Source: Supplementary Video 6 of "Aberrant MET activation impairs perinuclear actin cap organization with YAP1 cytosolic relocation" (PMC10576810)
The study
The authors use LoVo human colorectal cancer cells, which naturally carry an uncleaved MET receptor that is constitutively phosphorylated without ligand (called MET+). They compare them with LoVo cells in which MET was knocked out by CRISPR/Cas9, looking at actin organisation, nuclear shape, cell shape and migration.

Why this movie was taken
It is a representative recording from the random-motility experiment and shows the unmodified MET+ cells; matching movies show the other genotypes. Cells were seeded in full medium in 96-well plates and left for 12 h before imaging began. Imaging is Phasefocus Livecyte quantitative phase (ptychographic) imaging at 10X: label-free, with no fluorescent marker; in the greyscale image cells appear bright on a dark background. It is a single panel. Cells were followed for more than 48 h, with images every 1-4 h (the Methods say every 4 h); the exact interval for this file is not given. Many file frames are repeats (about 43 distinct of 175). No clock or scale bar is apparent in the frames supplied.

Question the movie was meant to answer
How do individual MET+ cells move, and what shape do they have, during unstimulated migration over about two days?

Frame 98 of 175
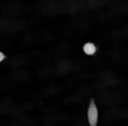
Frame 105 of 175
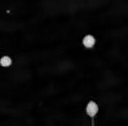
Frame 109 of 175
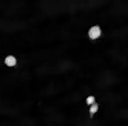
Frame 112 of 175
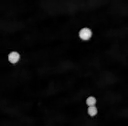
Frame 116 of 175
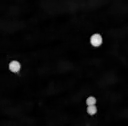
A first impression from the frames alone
The round cell moves as if on a leash: its long steps almost always reverse and it stays within one small territory. Seen: this unspread cell takes steps of up to more than a body diameter. By my rough eye tracking of the sampled images, almost every step from 98 to 134 points back against the previous one. It ends less than a diameter from where it was at 98, although an uncorrelated walk with these steps should carry it several diameters. It kept to a similar territory at about 49-84 and made one directed transfer of about three diameters between about 84 and 91. Inference: this is caged motion with a hop, not random motility or free drift. One flexible anchor (a thin retraction fibre or small adhesion patch below detection) could let the body swing until the anchor is replaced. If so, path length and speed would overstate migration and the cell's real migration would be the rare hop. Repeated plate movement rocking a tethered cell would look the same.

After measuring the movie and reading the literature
One round cancer cell lingers, hops, lingers again
One rounded colon cancer cell stays in a small patch with large back-and-forth steps, moves across to a second patch and stays there until it divides; the paper already plots such compact tracks for these cells, and whether a leash causes it was not tested.

What could not be tested comes first: with images about an hour apart and a 13-px cell, the cause of the motion cannot be established. The claim below concerns one cell.

This rounded, unspread MET+ colorectal cancer cell divides at about frame 137. The file holds 49 distinct images; position is good to about 0.1 px and the background is steady within 1 px, so its jumps are real. From 98 to 134 it takes ten steps averaging 0.7 of a diameter and ends 8.7 px from its start after a 94 px path. Seven of nine turns reverse, correlation between steps is -0.44, and squared displacement is flat. That window was picked by eye; allowing for this, the excess is borderline (p 0.03-0.14).

A test that chooses its own split favours two patches joined by a hop between 80 and 91, for the rounded phase 48-134 (p about 0.005-0.03). This went against my first reading, an ordinary random walk. So did the negative step correlation over the whole track (-0.24, p=0.03). But the pattern is lost when the oval phase is included (p=0.21-0.25), and 0 of 2 other MET+ tracks in the file show it. Reversal is also not significant in the first patch (5 of 9 turns). The count is therefore 1 of 3 MET+ tracks, from a post-hoc test.

The kinematics, a small territory with a rare transfer, is thus partly supported. The leash is untested. No anchor is visible; thin filaments do occur on other MET+ cells in Video 3, so a hidden one is possible. Steps are not clearly shared with the left round cell, but only eight could be compared, so local passive rocking stays open. The cell rim does not predict its next step, so active crawling is not shown either. Neither knockout track tested shows the pattern; round TPR-MET cells were too rare to track.

The paper already makes the biological point: MET+ cells are faster but meander, with condensed tracks that start and end at the same place, citing this video. Fig. 4a plots compact knots, some joined by long transfers, and Fig. 4c-e give speed and confinement ratio. Fig. 1 and Supp. Figs 4 and 5 add Livecyte shape and knockdown data, with no tether. Nearest outside work is footprint-guided return in MDCK cells and retraction fibres on rounding cells. Only the tether idea would be new, and it has no direct evidence here.

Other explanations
1) Flexible tether replaced at a rare hop (first reader), about 12%. FOR: two-patch pattern; late correlation -0.44 close to the -0.49 of a simulated cage; thin filaments on MET+ cells in Video 3; rounding cells can keep retraction fibres (PMC10165398). AGAINST: no anchor visible at high gain, though it could be below resolution; the first patch lacks significant reversals, but a 10-step test misses a true cage 30% of the time. 
2) Passive displacement of a loose cell by medium or plate motion, about 13%. FOR: round, unspread, rim does not predict steps. AGAINST: no clear shared steps with the left round cell (correlation 0.15; x -0.25, y 0.32; 8 steps only). The spread neighbour moves 0.8-2.6 px per step, but it is attached and so is no control for a loose cell. Not excluded. 
3) Attraction to its own footprint (PMC8257581), about 8%. FOR: predicts self-confinement in 2D. AGAINST: shown for MDCK cells; no substrate read-out here. 
4) Stage drift or centroid noise, below 2%: background within 1 px, centroid about 0.1 px.

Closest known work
Nearest: PMC10576810 (source, opened in passages, figure viewed): same cells, same video, compact tracks with high speed; left as new is only the tether idea and the patch-hop-patch statistics for one cell. PMC8257581 (opened, passages): cells retrace their own footprint, oscillating in 1D and subdiffusive in 2D; MDCK, no rounded tethered cell. PMC10165398 (opened, passages): interphase cells losing adhesion round up and leave retraction fibres; no such tracks. PMC6324209 (opened, passages): subdiffusive individual cell tracks described in 2D and 3D; no tether. PMC9889876 (opened, passages): actin-cap-deficient fibroblasts have lower motility. PMC5762343 (abstract only): non-adhered tumour cells drift and are tethered for imaging.

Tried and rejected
Stage drift (background within 1 px), centroid noise (about 0.1 px) and repeated frames (removed): rejected. Purely random motion: weakened, not excluded (two-patch p 0.005-0.03; whole track p 0.21-0.25). Visible anchor: none found. Rim predicting the next step: no. Shared sloshing: not seen, 8 steps only. Positive checks: correlation test finds the knockout spindle cell persistent (+0.42, p=0.0004) and a simulated 10-step cage in 70% of runs; patch test finds simulated two-patch tracks in all 500 runs.

